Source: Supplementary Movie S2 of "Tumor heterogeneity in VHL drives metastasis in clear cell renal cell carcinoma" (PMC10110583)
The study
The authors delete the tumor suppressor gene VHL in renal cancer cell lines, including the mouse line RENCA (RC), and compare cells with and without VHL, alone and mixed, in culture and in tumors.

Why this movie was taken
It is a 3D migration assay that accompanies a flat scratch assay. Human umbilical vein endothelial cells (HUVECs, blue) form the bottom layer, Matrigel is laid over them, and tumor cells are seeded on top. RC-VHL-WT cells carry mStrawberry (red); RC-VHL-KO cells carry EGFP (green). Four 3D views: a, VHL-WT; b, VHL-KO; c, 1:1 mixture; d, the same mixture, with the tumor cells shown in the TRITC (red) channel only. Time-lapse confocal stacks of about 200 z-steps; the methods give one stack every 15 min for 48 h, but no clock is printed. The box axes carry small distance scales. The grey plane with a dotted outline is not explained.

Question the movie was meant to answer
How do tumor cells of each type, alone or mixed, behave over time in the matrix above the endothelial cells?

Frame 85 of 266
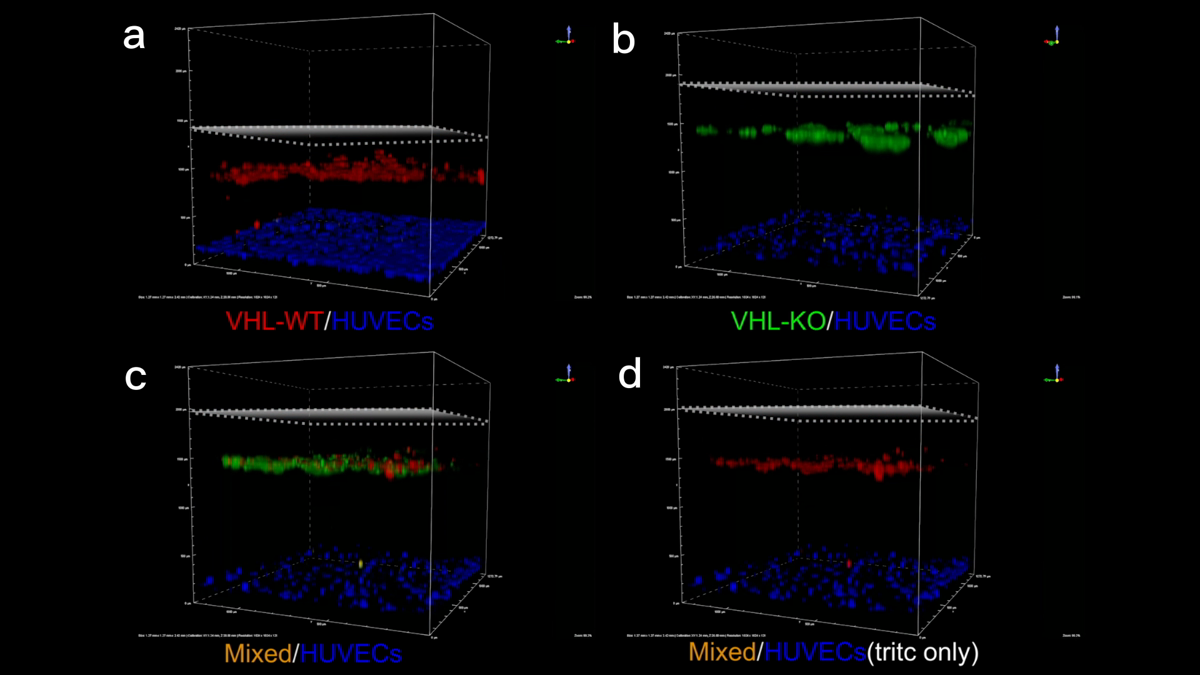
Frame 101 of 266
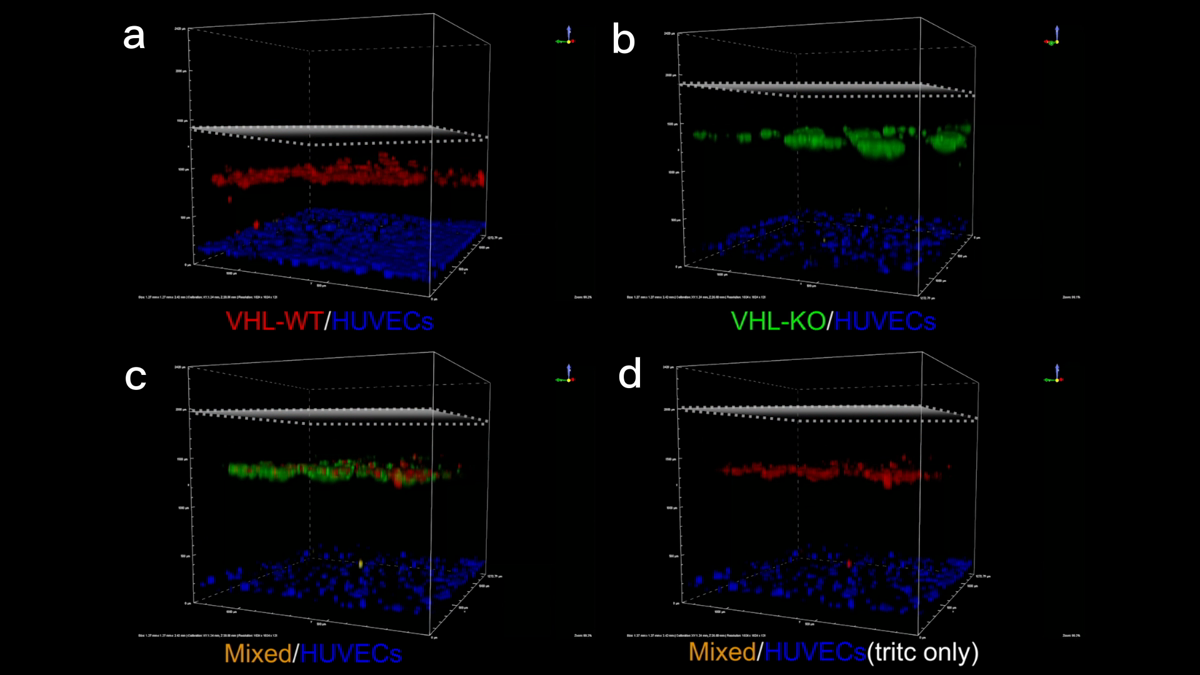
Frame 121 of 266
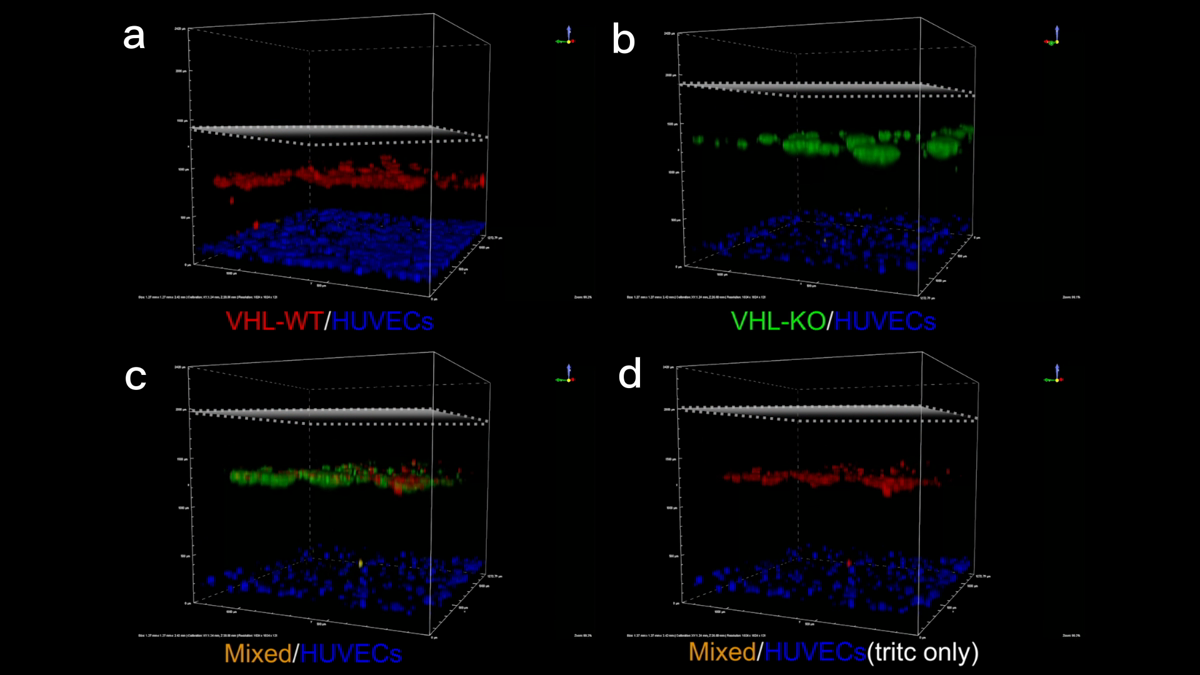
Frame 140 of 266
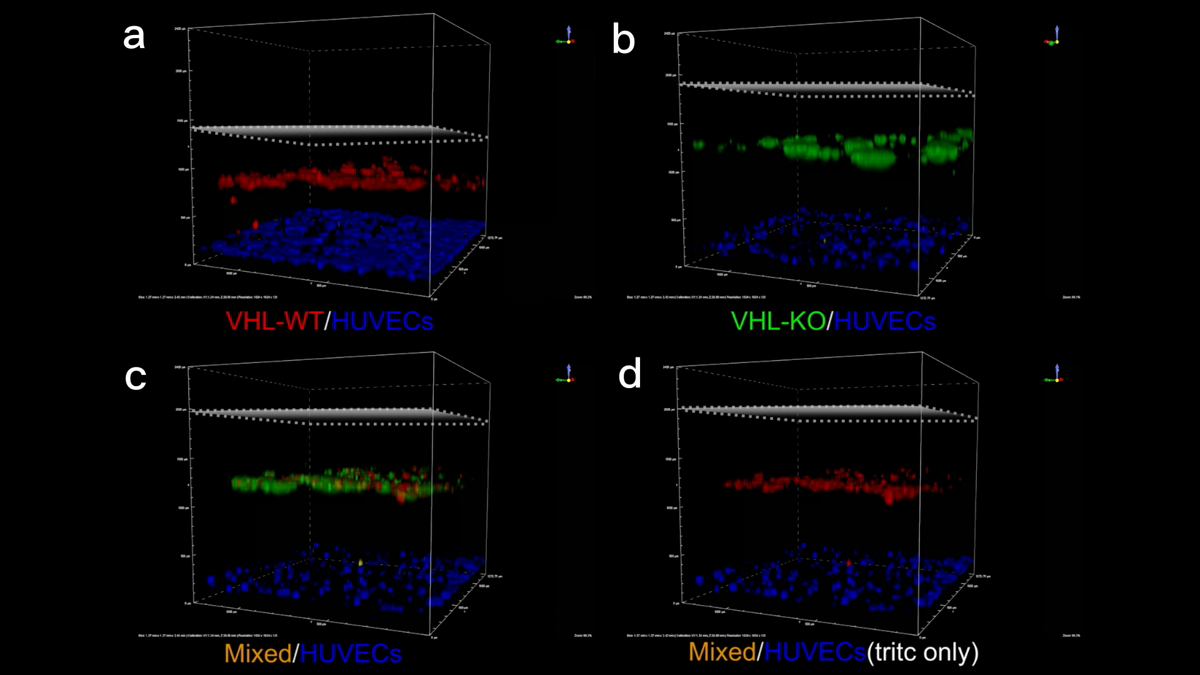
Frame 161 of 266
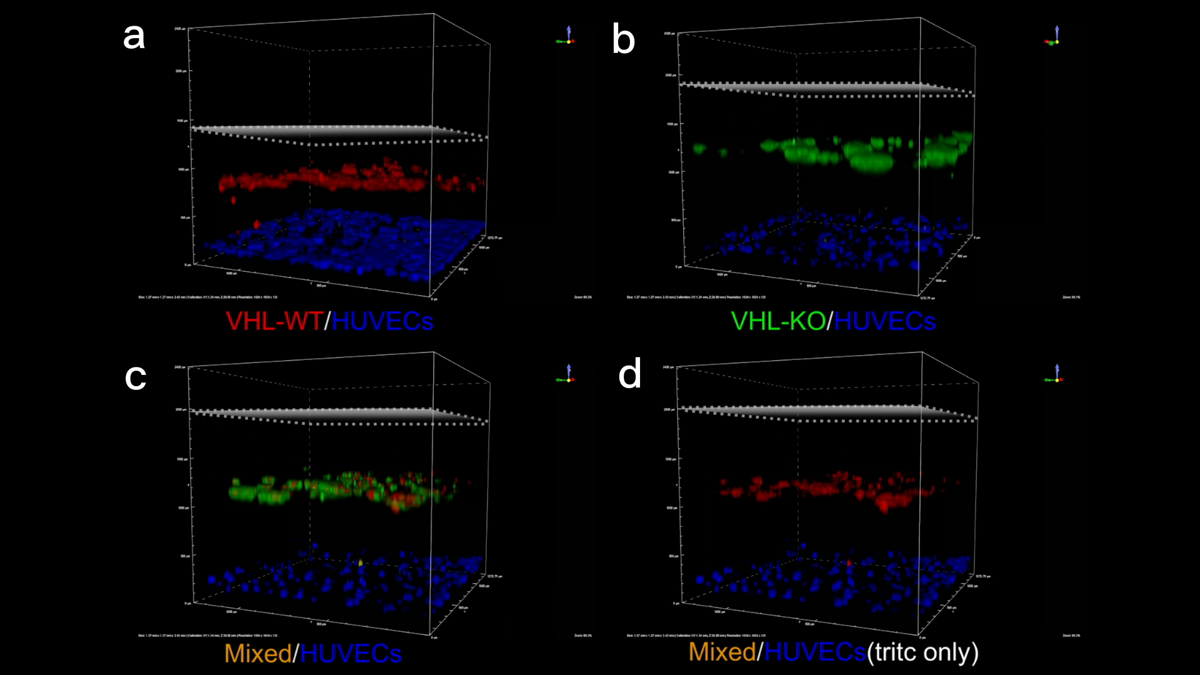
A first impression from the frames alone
Large clusters sink ahead and small ones are left above. Frames: small clusters become separated above the KO patches, and small cells of both types become separated above the mixed lobes. In the last mixed interval lobes drop about 75-120 µm and small cells about 20-75 µm. Uniform compaction cannot give two speeds at similar heights. Inference: joined cells could pool traction and proteases, or larger bodies could sink faster because weight rises faster with size than drag. It occurs with and without WT cells, so cluster size may matter more than mixing. Projection of cells at the back of the gel could exaggerate the gap.

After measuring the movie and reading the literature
Some mixed tumour lobes sink ahead of neighbours
In one gel with mixed tumour cells, five of six tracks placed on the lower lobes moved down faster on screen than all ten small objects near the end, but only two are surely faster once the tilted view is allowed for, and in the gel with VHL-deleted cells alone the view can explain the difference.

The tests that would settle this could not be run: there are no raw 3D volumes, no beads in the gel, no inverted chamber and no second mixed gel. What follows is from one perspective view of each gel.

The first reader saw thick patches falling ahead of small cells left above them, with VHL-KO cells alone and in the mixture. The main trap is perspective: the same true drop looks up to 1.67 times larger near the viewer. The endothelial floor stays put, so drift is not the cause.

In the VHL-KO gel the claim is not established. All three lobes fell more than five of eight small objects by over 2 px, but S2 and a small pair fell more than the lobes. One drop of 208-211 um fits all 11 tracks, a narrow window; the first half of the interval misses by 3 um. Size may or may not matter here.

In the mixed gel a difference is there. Between frames 140 and 161, five of six lobe tracks fell 8.5-10.5 px and ten of ten small objects 3.8-6.8 px. Only two lobe tracks, both green, are faster than every small object whatever their depth: 95-137 um against 33-78 um. No single drop fits all objects. The gap between cL2 and the small cluster above it doubled and ends at separate heights.

Several measurements speak against a size rule. The broadest tracked lobe moved like small cells; one fast track is a small clump; one small cluster kept pace with its lobe until frame 140. From 120 to 140 a uniform drop is allowed. My perturbation test excluded it there too, so that test is too lenient and I do not rely on it. Five tracks carry 2-3 px tracking error.

Cause is untested. Shared gel settling with extra local pulling or digestion by some lobes fits best. Uneven gel thinning and lobe thickening are serious rivals. Weight is unlikely as the main cause, by estimate only.

The nearest paper opened reports that PC3 clusters outrun single cells in Matrigel. What is left as new is modest: some lobes of one mixed layer advance ahead of small cells above. In the passages read, the source paper reports distance by cell type, not by cluster size. Its Supplementary Fig. 4g, the figure of this experiment, could not be opened. The only other movie opened is a flat assay.

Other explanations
1. Perspective alone. For: its 1.67-fold range can cover all 11 b tracks over 83-161, in a 3 um window. Against: excluded in c at 140-161; b 83-120 misses by 3 um. Probability that it suffices: b 0.6, c below 0.1.
2. Gel settling or thinning that differs by position, not by cluster size. For: broad cMidLobe moved like small objects; tracked patches of the WT gel also differ, 4.3-9.5 px. Against: cL2 and cTop2 share a screen column, though perhaps not depth. Not tested further. Probability 0.3.
3. Weight. For: direction is down and some lobes are fast. Against: Stokes drag predicts speed rising as radius squared, many-fold between lobes and single cells; observed screen ratios are about 1.3-2.8. Textbook estimate, no inversion test; a minor share is possible. Probability as main cause 0.1.
4. Lobes thickening, merging or changing shape so that the tracked centre moves. For: lobes deepen during the interval. Not separated from bodily movement. Probability as main cause 0.15.

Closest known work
Nearest: PMC3554680 (passages opened). PC3 clusters in 3D Matrigel move faster and farther than single cells. Same: cohesive groups outrun singles in Matrigel. Differs: prostate cells, elongated clusters, N-cadherin dependence, no descending layer. Left as new: only that some lobes of a mixed VHL-WT and VHL-KO layer advance ahead of overlying small cells, in one gel.
PMC6027966 (opened): colonies deform hydrogels more than single cells; elastic gels, mainly lateral displacement.
PMC4791242 (opened): spheroids pull collagen at least 3-fold more than dispersed cells; embedded, collagen.
PMC6834294 (opened): cells condense into clusters and move with Matrigel; planar networks, not depth.
PMC4571640 (opened): MDCK cells reshape Matrigel by contractile force; no descent speed by size.

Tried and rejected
Floor or focus drift: rejected. Repeated frames as cause: present but common to neighbours in a panel. Uniform descent with perspective: possible in b over 83-161 and 120-161 and in c over 120-140; excluded in c for 83-120, 140-161 and 83-161. General size rule: not supported, given S2, S4 pair, cRed3 and cMidLobe. Perturbation test: set aside as too ready to exclude. S2 is a weak track (lowest match 0.94; it starts beside S1). WT panel: drops of 2.8-9.5 px for cells in the gel, no separate thick lobes tracked, not a clean negative control. Edge test shows thickening only and does not separate objects. Searches for gravity settling of aggregates in Matrigel found no direct match.

